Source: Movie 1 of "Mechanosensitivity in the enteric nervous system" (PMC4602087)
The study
The authors review how neurons of the gut wall respond to mechanical stress (compression, stretch, shear), drawing partly on their own voltage-sensitive dye recordings.

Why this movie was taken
It illustrates compression with a von Frey hair, a fine probe, applied to a neurite of an enteric neuron in primary culture. The source species is not stated for this movie; the related culture work used guinea pig and human neurons. The dye Di-8-ANEPPS sits in the membrane and outlines cells in white (originally red). The yellow arrowhead marks the stimulation site. A colour overlay codes the neuron's signal; red stands for action potential discharge. The trace below is the signal of this neuron over the whole recording, and a running bar marks elapsed time from 0 to 2.0 s. Playback is slowed. The bar is near the left of the trace in both the first and last usable frames, so the recording may be replayed; this is unsure. No scale is given.

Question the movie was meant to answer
Does the neuron's electrical activity change when its neurite is probed, and if so, when and for how long?

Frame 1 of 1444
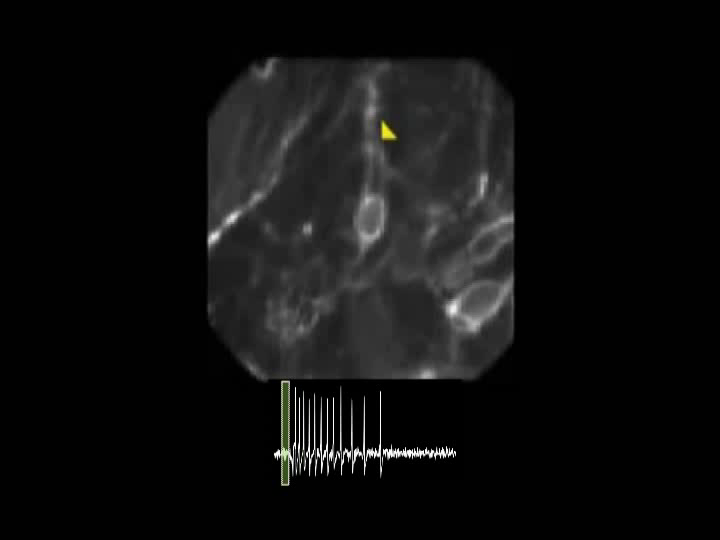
Enteric neurons run the gut's local reflexes, and many also sense deformation of the gut wall directly. Here one cultured neuron has an oval soma outlined by Di-8-ANEPPS in its membrane, with a neurite running from one pole past the arrowhead and a shorter process leaving the other. At least two other cell bodies and several fibres lie nearby.

Such a neuron normally holds a negative resting potential. Pressing the neurite probably opens mechanically gated cation channels there; if the local depolarization reaches threshold, sodium channels fire action potentials that spread to the soma. Because the probe targets the neurite, the experiment asks whether this process can itself act as the sensor, and whether firing persists or adapts.

The neuron is quiet now: no discharge overlay marks it, and the time bar sits on flat baseline just before the first spike. The trace, drawn in advance, shows about twelve spikes to come, closely spaced at first and then further apart, before silence. If it spans the full 2.0 s, the burst lasts roughly 0.9 s, which suggests adaptation, though the end of the stimulus could also stop it. The frame does not show when compression begins, so latency cannot be read yet.

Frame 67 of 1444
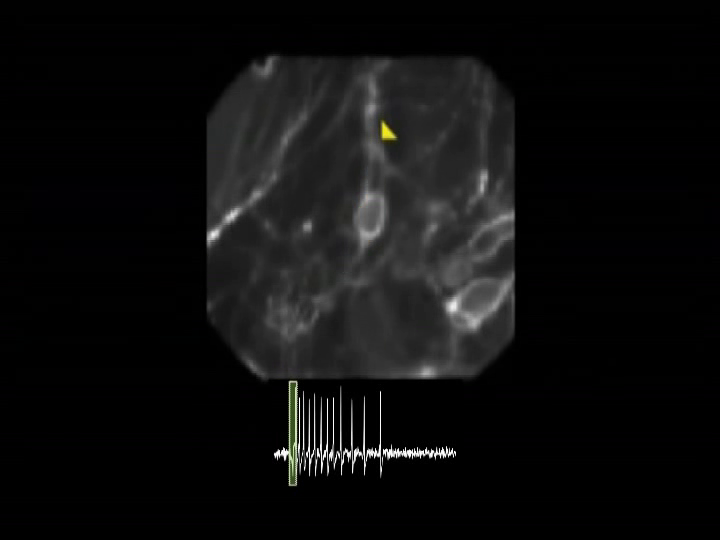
The neuron has fired its first action potential and is already back near rest, about 80 ms after the opening frame if the trace spans 2.0 s. A signal close to the discharge code ringed the soma, then filled it, and continued more weakly along the neurite toward the probed site and into the opposite process. It was gone within about 11 ms, as expected when sodium channels open and inactivate and potassium channels repolarize the membrane; enteric spikes in related cultures last 3 to 4 ms (PMC4569744).

For about 20 ms before this spike, one to four small spots appeared on the neurite between the probed site and the soma. Meanwhile the trace dipped below baseline, then climbed slightly above it. Spots and climb may be local depolarization from mechanically gated channels, reaching threshold. However, the spots shift between opposite edges of the neurite, so displacement by the probe could also produce them, and the dip may be the movement of the probe's arrival.

Neighbouring cells stay unmarked, but the overlay may be drawn for this neuron only, so this says little about the network.

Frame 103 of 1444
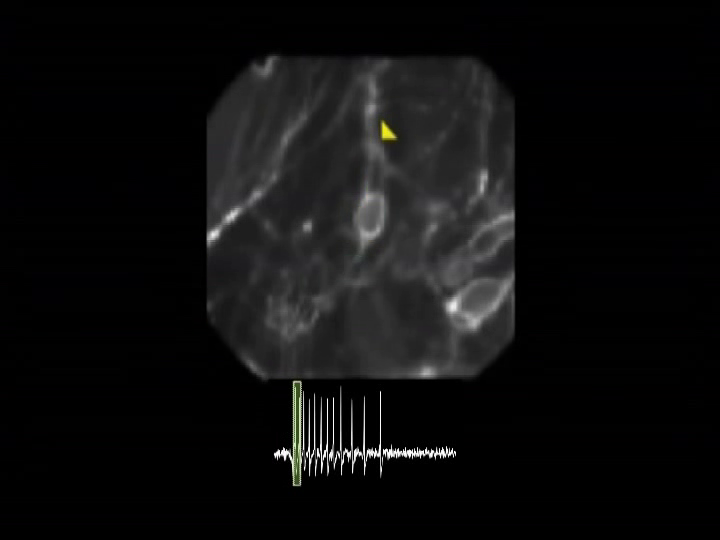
The neuron has fired its second action potential and returned to rest, about 44 ms after the first if the trace spans 2.0 s, or some 22 Hz. A weak signal first outlined the soma membrane; within about 4 ms a signal close to the discharge code filled most of the soma and reached the neurite toward the probed site, the opposite process and a short side projection. It vanished in the next few milliseconds. That speed fits sodium channels opening and inactivating while potassium channels repolarize the membrane, and firing again so soon shows that enough sodium channels had recovered.

The soma outline appeared before most of the neurite, but the neurite signal is weaker and may simply cross the display threshold later. A single spot near the probed site had flashed about 10 ms before the soma lit up. This order would suit excitation starting in the process, but one spot is weak evidence. The somatic signal is firmer, because it ringed the cell, whereas displacement should brighten one edge and dim the other.

The soma is now unmarked, and neighbouring cells stayed unmarked.

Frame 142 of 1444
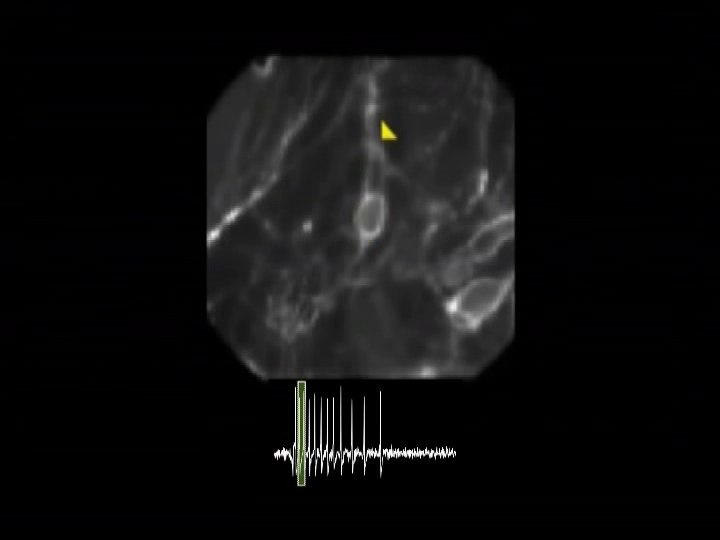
The neuron has fired a third action potential, and its membrane has already returned to rest. A signal close to the discharge code ringed the soma membrane, then filled most of the soma, and continued more weakly along the neurite toward the probed site, with faint spots on the opposite process. It was gone within about 11 ms, if the trace spans 2.0 s. The spike thus involved both soma and processes, but they appear together. Spikes in related cultures travel at about 0.19 m/s (PMC4569744), which would cover even 150 µm in under a millisecond, so the direction of spread is unlikely to be resolved here. The weaker neurite signal may reflect less membrane there rather than less depolarization.

The first three spikes are about 45 ms apart, or some 22 Hz, with no slowing yet. Mechanically gated current probably still drives the neuron, although an initial trigger could also start self-sustained firing.

A lone neurite spot also flashed between these spikes, some 30 ms before the soma fired, which weakens my earlier suggestion that such spots show excitation beginning in the process. Neighbouring cells remain unmarked.

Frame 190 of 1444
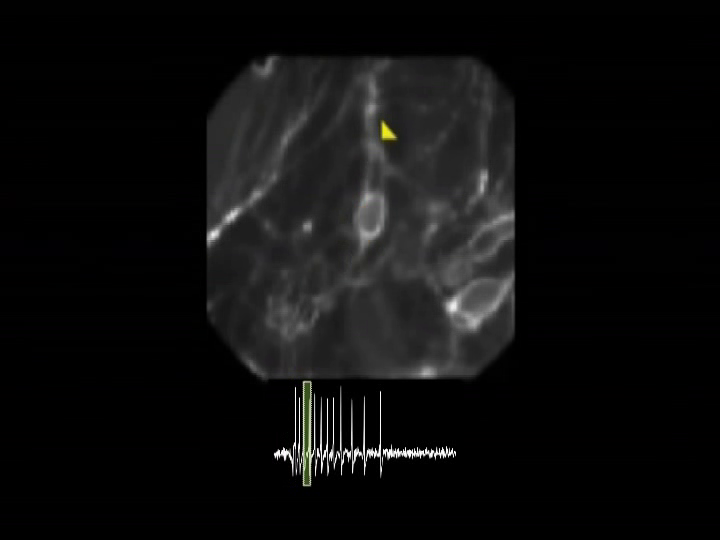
The neuron has just fired its fourth action potential and is back near rest. A signal close to the discharge code filled most of the soma, with weaker signal along the neurite toward the probed site, into the opposite process and onto the side projection, and it vanished within about 7 ms if the trace spans 2.0 s.

The spike came about 60 ms after the third, against about 45 ms for the two intervals before. Firing has therefore eased from some 22 Hz to 16 or 17 Hz, a first sign of adaptation. Potassium channels probably reset the membrane after each spike, and a remaining depolarizing drive, perhaps mechanically gated current, now takes longer to bring it back to threshold.

Spots flashed on the neurite during this gap: one near the probed site midway through, then two at different places in the last 7 ms or so before the soma fired. The last two could be excitation in the process, but they show no orderly advance toward the soma, so noise or displacement remains as likely. Neighbouring cells stay unmarked.

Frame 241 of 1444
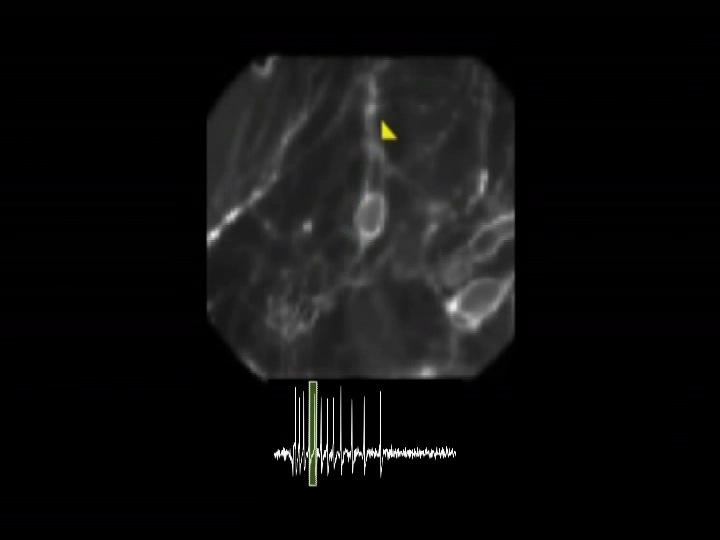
The neuron has just fired its fifth action potential and is again near rest. A signal close to the discharge code filled most of the soma and entered the neurite, the opposite process and the side projection, then vanished within about 7 ms if the trace spans 2.0 s. The spike therefore still invades the whole visible cell.

Spikes three to five are about 60 ms apart, against roughly 45 ms at the start. The lower rate of 16 or 17 Hz has thus held for two intervals. Declining mechanically gated current or growing potassium current could each cause such early adaptation. The trace dips below baseline after spikes, which would fit an afterhyperpolarization, though signal filtering could also produce it.

A single spot flashed on the neurite near the probed site about 20 ms before the soma fired, with no spread visible between the two. Neighbouring cells stay unmarked.

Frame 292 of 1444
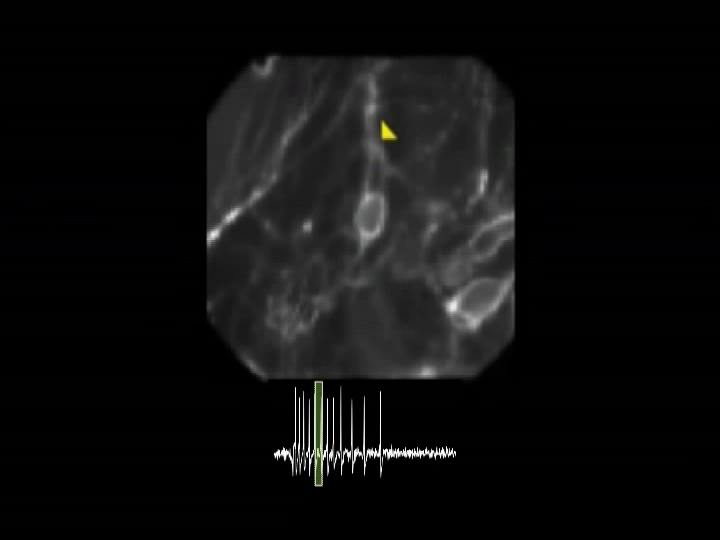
The neuron is silent between its fifth and sixth action potentials. About 65 ms have passed since the fifth if the trace spans 2.0 s, and neither soma nor neurite carries any overlay in this interval, not even the small neurite spots. The gap is already slightly longer than the two before it, which were near 60 ms, so firing is at or below about 15 Hz.

Spike height on the trace varies without falling steadily over the first five spikes. That argues against cumulative sodium channel inactivation or depolarization block as the cause of slowing, although brief spikes can be sampled unevenly. More likely the neuron simply takes longer to reach threshold, through fading mechanically gated current or accumulating potassium current; the trace cannot separate these.

Neighbouring cells stay unmarked, but if the overlay is drawn for this neuron only, that does not rule out synaptic recruitment.

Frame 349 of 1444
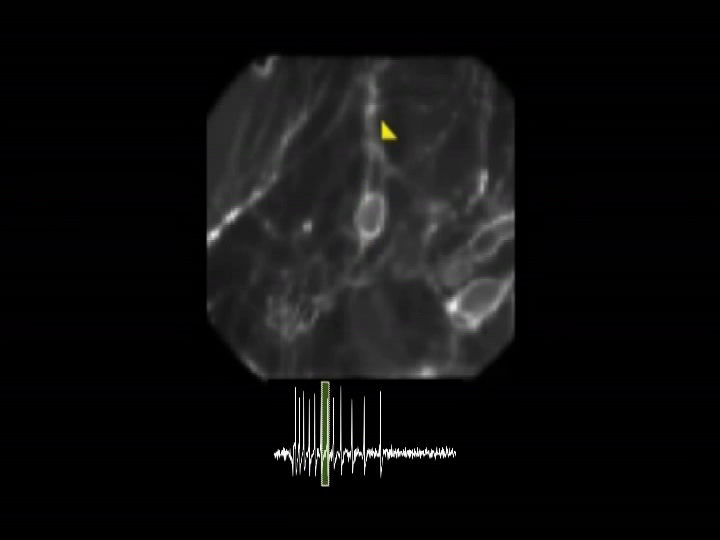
The neuron has fired its sixth action potential and then stayed silent for about 60 ms, if the trace spans 2.0 s. A signal close to the discharge code filled most of the soma, with weaker signal on both edges of the neurite and on the opposite process; it then thinned to a ring along the soma membrane before vanishing, all within about 11 ms. This fading fits repolarization, with the ring persisting where dyed membrane is densest.

The fifth and sixth spikes are about 70 ms apart, or some 14 Hz. After the early drop from 22 Hz, the intervals now lie near 60 to 70 ms, so firing is slowing only gently. Depolarizing drive and potassium current are probably close to balance for now, with some mechanically gated current persisting, although self-sustained firing remains possible.

No neurite spots appear in the silence, which gives no sign of a visible local build-up in the process. Neighbouring cells stay unmarked.

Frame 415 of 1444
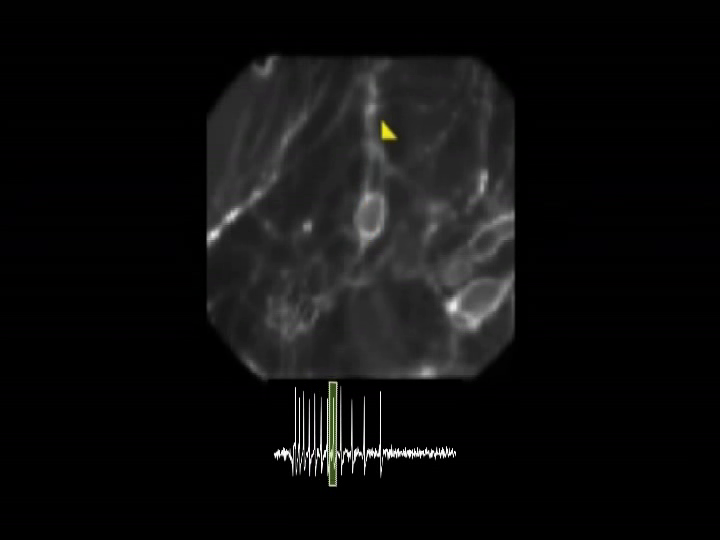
The neuron has fired its seventh and eighth action potentials, and the eighth has only just ended. Each time a weak signal first ringed the soma; within about 4 ms a signal close to the discharge code filled it, with weaker signal on the neurite toward the probed site, on the opposite process and on the side projection. The soma outline again appeared before most of the neurite, which may mean only that the thin process crosses the display threshold later. A neurite spot preceded the eighth spike by about 4 ms, but none preceded the seventh.

The intervals are about 70 and 65 ms if the trace spans 2.0 s, so firing holds a plateau near 15 Hz. Drive and potassium current are probably roughly balanced.

Firing has now lasted just over 0.4 s, much longer than a single touch-evoked spike. In related cultures, enteric neurons pressed throughout the recording adapt at different rates (PMC4569744); this one cannot be placed among them from the images alone, because the probe's timing is not shown. Neighbouring cells stay unmarked.

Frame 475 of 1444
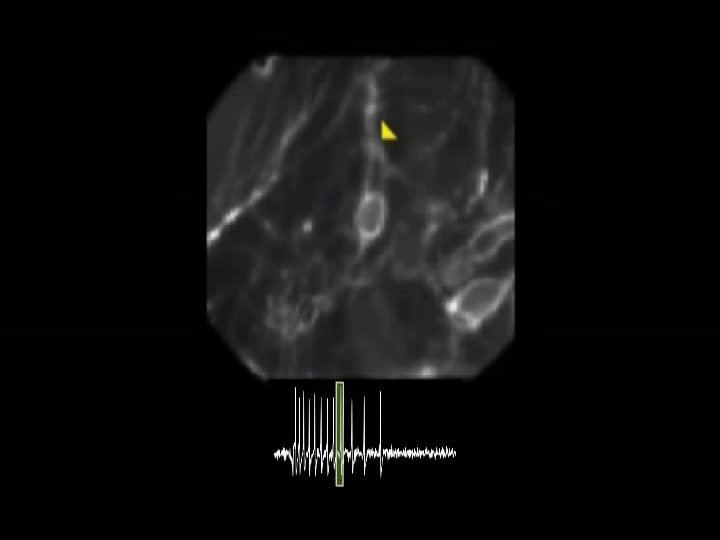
The neuron has spent this whole interval silent after its eighth action potential, with no overlay on the soma or neurite and none of the small neurite spots. About 75 ms have passed since that spike if the trace spans 2.0 s, already longer than any earlier gap, so firing has dropped below the 15 Hz plateau to about 13 Hz or less.

The eighth spike filled the soma as the earlier ones did, so the neuron is not failing to spike. This suggests that slowing reflects a longer climb to threshold, with potassium current now outweighing a constant or fading mechanically gated drive. Gradual release of the probe could look the same. The trace shows only a brief undershoot after the eighth spike and then values near baseline, so no large, slow hyperpolarization is visible.

Neighbouring cells stay unmarked.

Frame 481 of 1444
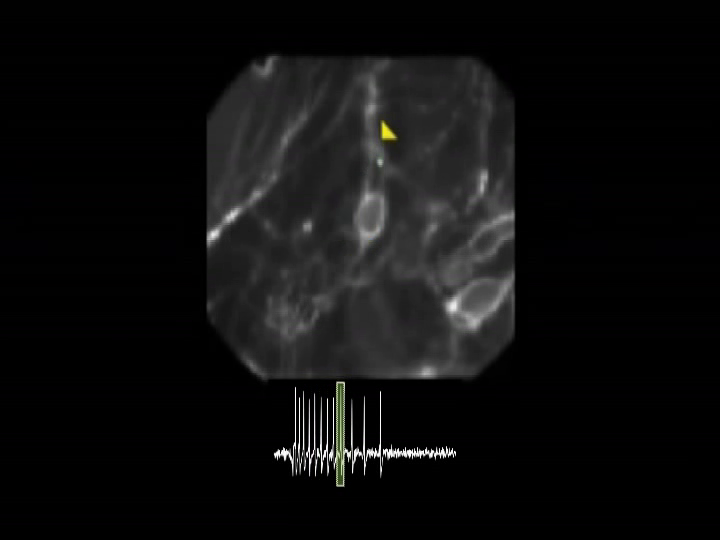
The neuron fires its ninth action potential, and the depolarization is seen across the cell. A signal close to the discharge code filled the soma, with weaker signal along both edges of the neurite toward the probed site, and extended into the opposite process and a short side projection. Signal of the same kind on both edges fits a voltage change better than displacement. Soma and processes appear together, so the spike's starting point remains unresolved.

The signal vanished within roughly 7 ms if the trace spans 2.0 s, as expected when sodium channels inactivate and potassium channels repolarize the membrane. The spike came about 80 ms after the eighth, so the rate is near 12 Hz, down from the 15 Hz plateau.

The signal covers at least as much of the cell as in the first spike, half a second earlier. Full invasion of the soma this late supports slower recruitment to threshold, not failing spikes. The lone neurite spot remaining now follows the spike, so it is not evidence of initiation there. Neighbouring cells stay unmarked.

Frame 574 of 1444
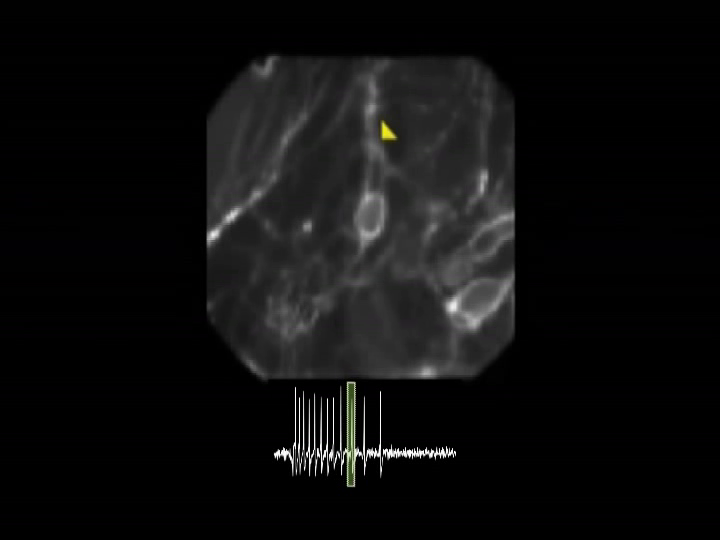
The neuron has repolarized from its ninth action potential and stayed silent for about 115 ms, if the trace spans 2.0 s. Soma and neurite carry no overlay, so the tenth spike has not yet been displayed, although the bar already covers it on the trace.

This is the longest gap so far. The rate has fallen to between 8 and 9 Hz at most, from 12 Hz one interval earlier and 22 Hz at the start. After the ninth spike the trace undershoots briefly, then returns to near baseline well before the next spike. It shows no large, lasting hyperpolarization, which somewhat weakens my suggestion that potassium current dominates the slowing. However, related recordings were band-pass filtered at 3 to 300 Hz before the signals of single neurons were separated (PMC4569744), so a slow potassium-driven hyperpolarization, or the slow climb to threshold, could be hidden here too. Fading mechanically gated drive remains equally plausible.

Neighbouring cells stay unmarked.

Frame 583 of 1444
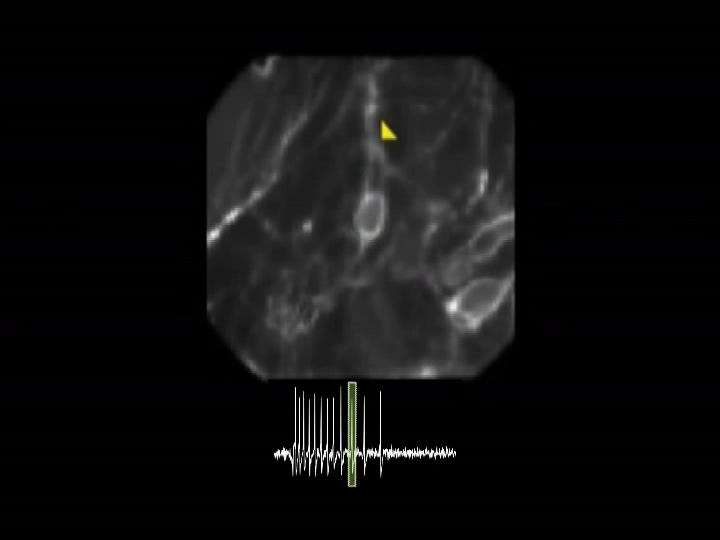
The neuron has fired its tenth action potential, and its membrane is already back near rest, so spikes still spread around the soma even though the rate has dropped to about 8 Hz. The depolarization appears in two steps. A weaker signal first outlined the soma and marked the neurite toward the probed site and the start of the opposite process, with one stronger patch on the soma's flank. Roughly 4 ms later, if the trace spans 2.0 s, a signal close to the discharge code ringed the soma membrane without filling its middle. All of it vanished within about another 4 ms.

This sequence fits rapid sodium channel opening followed by repolarization. The centre may be unfilled because the sampled moments missed the peak; this spike is also the lowest on the trace so far. The strongest signal lay at the pole away from the probe. The spike-generating zone could be there, some distance from the pressed site, but uneven dye or membrane signal could look the same, and the seventh spike began more strongly on the other flank. Neurite and soma appeared together, so the direction of spread remains unresolved. Neighbouring cells stay unmarked.

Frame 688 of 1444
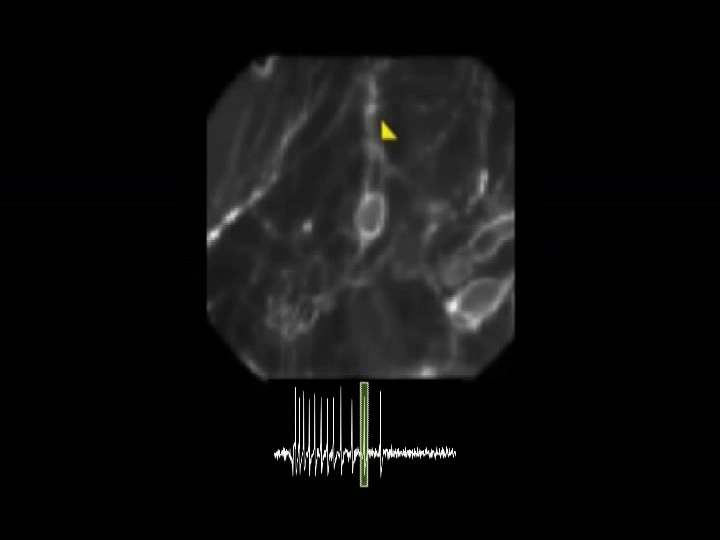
The neuron has repolarized from its tenth action potential and spent about 130 ms near rest, if the trace spans 2.0 s. Soma and neurite carry no overlay, so the eleventh spike has not yet been displayed, although the bar already covers it on the trace.

Firing is now near 7 Hz, below the 8 Hz of the previous interval, so the slowdown is progressive. A gap this long far exceeds the usual recovery time of fast sodium channels, so refractoriness is unlikely to set the rate, and weak net drive to threshold probably does.

In intact ganglia, AH-type enteric neurons can follow spikes with a hyperpolarization lasting seconds. Continued firing argues against a strong version here, unless mechanical drive overrides it. A single neurite spot flashed about 35 to 40 ms after the tenth spike, long before the next was due, so it looks more like noise than the start of a spike. Neighbouring cells stay unmarked.

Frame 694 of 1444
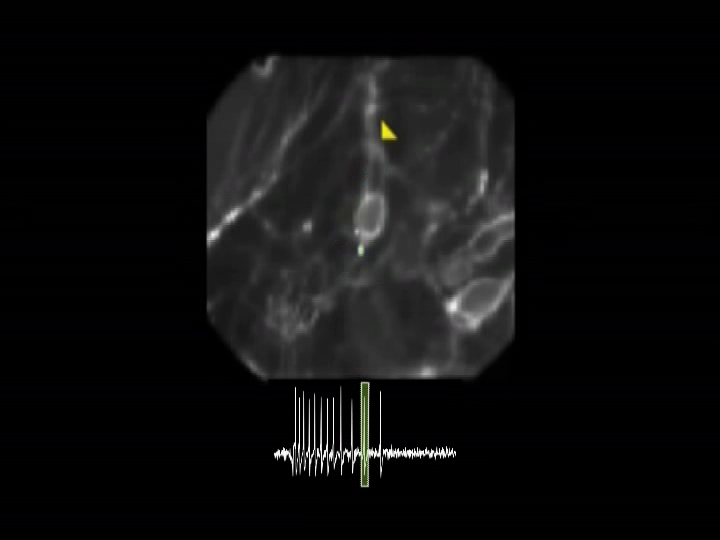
The neuron fires its eleventh action potential, which again engages the whole soma, and repolarizes within about 7 ms if the trace spans 2.0 s. A signal close to the discharge code filled most of the soma, with weaker signal along both edges of the neurite toward the probed site, into the opposite process and onto the short side projection. This closely matches the ninth spike, so the lower rate, now about 7 Hz, has not visibly reduced spread through the cell.

As the soma returned to rest, two weak spots lingered, one on the opposite process and one on the adjoining edge of the soma. They could mean that this end of the cell repolarizes last, as it would if the spike travelled outward from the neurite and soma; that slightly weakens my suggestion that spikes start at this pole. Such small spots may equally be noise or slower local repolarization. Neighbouring cells stay unmarked.

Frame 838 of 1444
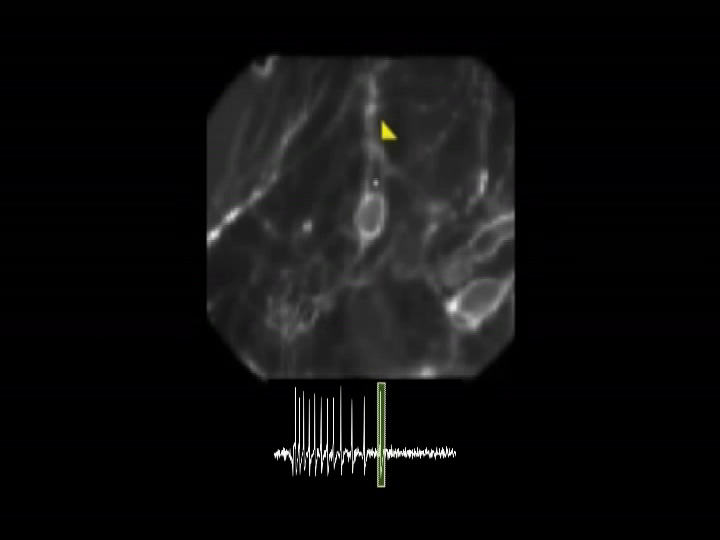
The neuron has repolarized from its eleventh action potential, stayed near rest for about 180 ms if the trace spans 2.0 s, and reached its twelfth and last, now under the bar's middle. The soma carries no overlay, and a single spot marks the base of the neurite on the probed side. It could be the start or tail of this spike's signal, but similar spots have appeared without a spike, so it does not locate initiation.

Firing has fallen to between 5 and 6 Hz. The last four gaps, near 80, 120, 135 and 180 ms, lengthen steadily while the spikes stay tall, so net depolarizing drive is probably weakening until it barely reaches threshold. Closing mechanically gated channels, potassium current or gradual release of the probe would each produce this pattern.

The neurite spots stayed absent through most of this gap, giving no sign of a visible local build-up in the process. Neighbouring cells stay unmarked.

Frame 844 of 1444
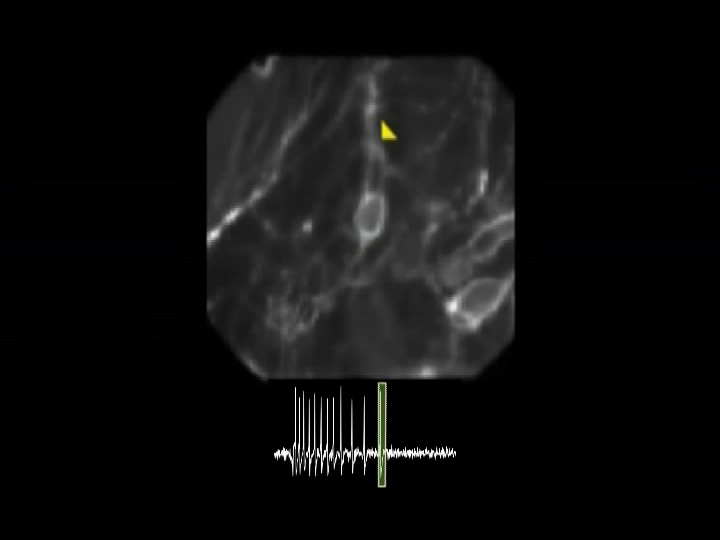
The neuron fires its twelfth and last action potential on the trace, then repolarizes within about 7 ms if the trace spans 2.0 s. A signal close to the discharge code filled most of the soma, with weaker signal along the neurite's edges toward the probed site, into the opposite process and at the short side projection. This closely matches the ninth and eleventh spikes. The burst therefore ends after a spike that still invades the cell, not after progressively failing ones, which supports loss of drive to threshold over depolarization block.

The spot at the neurite's base came about 4 ms before the somatic signal, so it was not the spike's tail. That order would suit excitation arriving from the probed side, but one spot remains weak evidence.

The twelve spikes span about 0.94 s, an average near 13 Hz. In related cultures the carbon-fibre probe was held down throughout recordings of this length (PMC4569744). If the same was done here, the slowing is adaptation rather than release, but this movie does not show the probe's timing. Neighbouring cells stay unmarked.

